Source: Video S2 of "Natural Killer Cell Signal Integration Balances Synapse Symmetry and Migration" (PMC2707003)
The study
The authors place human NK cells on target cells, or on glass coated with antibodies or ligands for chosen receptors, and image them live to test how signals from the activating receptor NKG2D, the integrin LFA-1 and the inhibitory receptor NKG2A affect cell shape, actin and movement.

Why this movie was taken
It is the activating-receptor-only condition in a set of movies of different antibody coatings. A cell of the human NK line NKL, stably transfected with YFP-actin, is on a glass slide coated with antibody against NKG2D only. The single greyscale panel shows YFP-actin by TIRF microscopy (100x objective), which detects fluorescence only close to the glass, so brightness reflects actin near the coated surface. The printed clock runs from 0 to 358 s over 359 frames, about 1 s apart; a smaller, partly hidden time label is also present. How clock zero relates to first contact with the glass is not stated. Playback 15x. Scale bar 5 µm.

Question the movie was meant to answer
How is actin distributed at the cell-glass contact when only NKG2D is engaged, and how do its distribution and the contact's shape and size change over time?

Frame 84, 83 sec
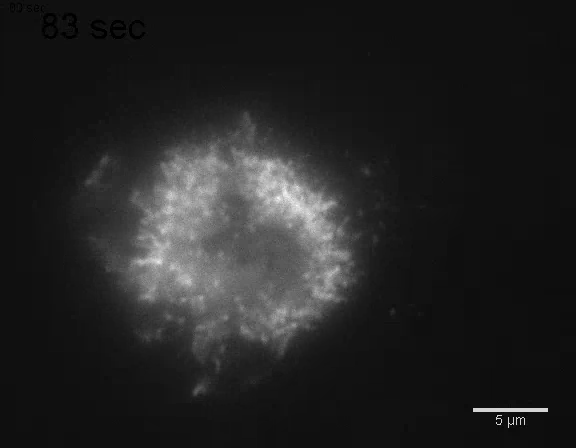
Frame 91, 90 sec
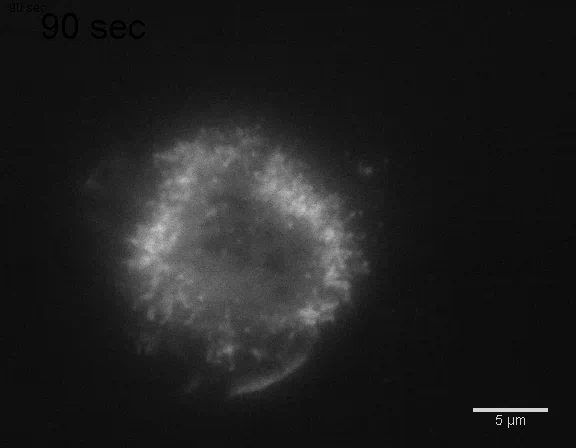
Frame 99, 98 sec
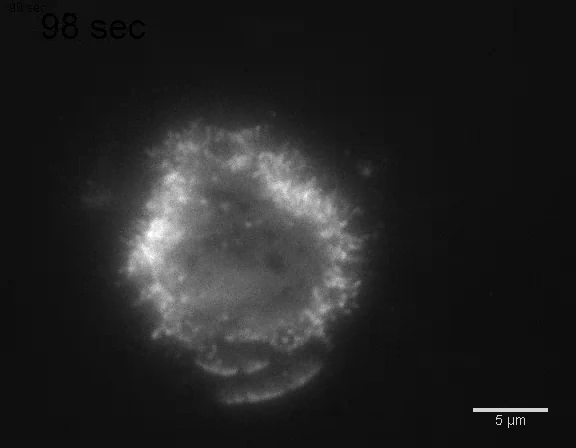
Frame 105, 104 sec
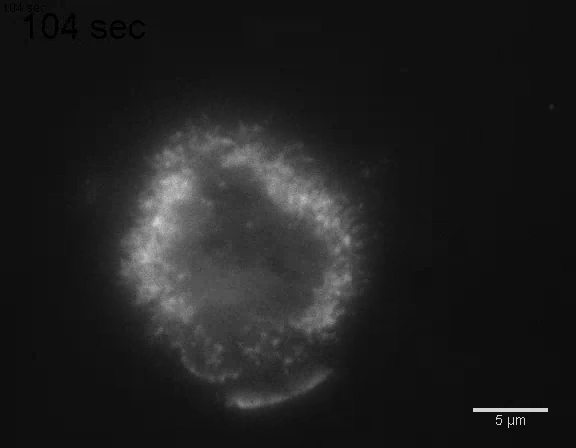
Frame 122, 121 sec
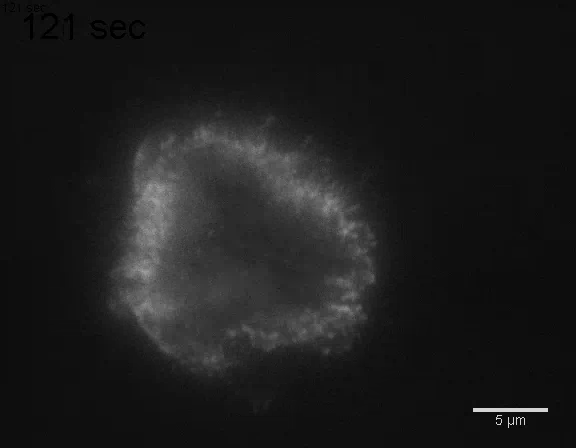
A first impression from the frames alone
The ring travels outward as a band, without visible inward flow. Seen: the clearing widens from about 6-7 to 11-12 µm while the band moves outward with the margin, and the notes record outward drift of its features until about 165 s. Established: T-cell synapse lamellipodia show inward retrograde flow; weak or absent flow has been reported in other NK cells (PMC5835143). Inference: with antibody to NKG2D alone, the ring may be a propagating assembly front with trailing disassembly. Alternatively, filaments are carried outward with the spreading membrane.

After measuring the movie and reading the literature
Actin ring streams outward outside, inward inside
In the one natural killer cell filmed spreading on antibody to a single activating receptor, the actin ring is not one band moving out: short bursts of actin brightness keep running outward through its outer micrometre, while brightness patterns about two micrometres further in drift slowly inward.

This is one cell, and the deciding tests (photobleached marks, inhibitors, a second cell) cannot be run on it. What follows is motion of brightness, not proven filament motion.

A natural killer cell settling on antibody to NKG2D builds a ring of actin at its contact edge. The first reader saw the ring travel outward as one band, without inward flow. Half of that holds.

The ring does move out: its outer diameter grows from 13.7 to 16.9 µm between frames 84 and 166, with a stable centre. But it is not one moving band. Kymographs show many short streaks that start inside it and run to the margin, some while the inner border stands still. At the edge, motion power is outward in 12 of 12 sectors in all four windows tested, and 0.67 µm inside in 11-12 of 12. It stays outward when edge movement is followed, though only in 7 of 12 sectors in the first window. Streaks go at about 4-7 µm/min, mostly faster than the edge. The bias fades as spreading ends.

The claim of no inward flow fails further in. At 2.4 µm inside the margin, motion is inward in 10, 9, 12 and 12 of 12 sectors, below its null, at about 3 µm/min from frame 124. Moving the centre by 1 µm changes nothing. Outward-only simulations did not give this reversal; divergent ones did.

Some results speak against a strong reading. Optical flow over the whole band was weak. Static flicker on a growing band mimicked outward bias in the frame-104 window, though not later. At frame 104 the inward signal held only at short lags. Brightness and edge speed correlate only about 0.2. The other conditions lack the full pattern, but NKG2A and LFA-1 show weak outward bias in places, and the NKG2D+NKG2A movie is inward throughout.

I favour repeated assembly waves or ruffling bursts at the margin over a rearward inner network, as inference. Transport with the membrane, and sheets dipping in and out of the TIRF field, remain possible.

The paper already says that waves of actin propagate in the ring; its Figures 1-3 give no actin direction or speed. The nearest paper reports outward waves with retrograde flow in primary T cells; NK studies report short outward bursts or fast retrograde flow. What is left is the depth split in one NK ring: a new case of a known kind.

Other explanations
1) Filaments carried bodily outward with the membrane: about 12%. For: same direction. Against: streaks faster than the edge and still present after edge following. Not excluded without marks.
2) Ruffles or sheets entering and leaving the TIRF field (height effect): about 17%. For: free bright arcs at the lower margin f88-117; paper calls the lamellipodia ruffled. Against: streaks all round, inside the attached band.
3) Single outward front with trailing disassembly and no inward motion (first reader): about 7%. Against: multiple streaks; inner inward bias, which outward-only simulation did not give (all ratios above 1.3).
4) Artefact (drift, growth of the band, centre choice, compression): about 4%. For: static simulation is edge-biased in the f104 window. Against: later windows, shuffle nulls, centre shifts, opposite signs at different depths in the same frames, and the same pipeline gives near 1 in S3.

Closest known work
Nearest, PMC12936205 (opened): primary T-cell synapses, repetitive outward actin wavefronts co-existing with retrograde flow, actin ~41 nm/s, on bilayers with anti-CD3 + ICAM-1; outward flow missing in Jurkat. Same: outward waves plus inward flow. Different: T cell, integrin ligand, the two motions described at the same subsynaptic locations. Left as new: an NK line on NKG2D antibody alone, and separation by depth (1 cell).
PMC2707003 (opened): same movie; waves propagate in the ring; no direction, speed or inward part.
PMC5835143 (opened): NK92 on anti-CD18 + anti-NKp30; no persistent retrograde flow, only short outward polymerisation with protrusion. Different: after synapse formation, no inward component.
PMC9367451 (opened): YTS NK cells on anti-CD28; continuous retrograde flow 0.15 µm/s in the outer lamellipodium, where this cell shows outward motion.
PMC5762918 (opened): ventral F-BAR/actin waves ~1 µm/s, about ten times faster.
PMC1945041 (Hem-1 waves): not in the collection, known only by citation.

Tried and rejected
Gradient optical flow over the whole band: only 0.2-0.3 µm/min, biased low by noise and frozen compression blocks; counted against, not as proof of absence. Whole-band displaced correlation mixes both directions: 1-2.7 µm/min outward. A single wave period: broad spectrum, nominal 23 s, not claimed. Waves driving edge protrusion: correlation ~0.2, outermost brightness lags the edge, deeper brightness leads slightly; not claimed. Edge-following ratios in the inner band (0.25-0.52 from f84 and f104) are partly a trivial result of subtracting an advancing edge, so only lab-frame ratios are used for inward motion. Strict absence in other conditions: withdrawn after weak biases in S3 and S5.

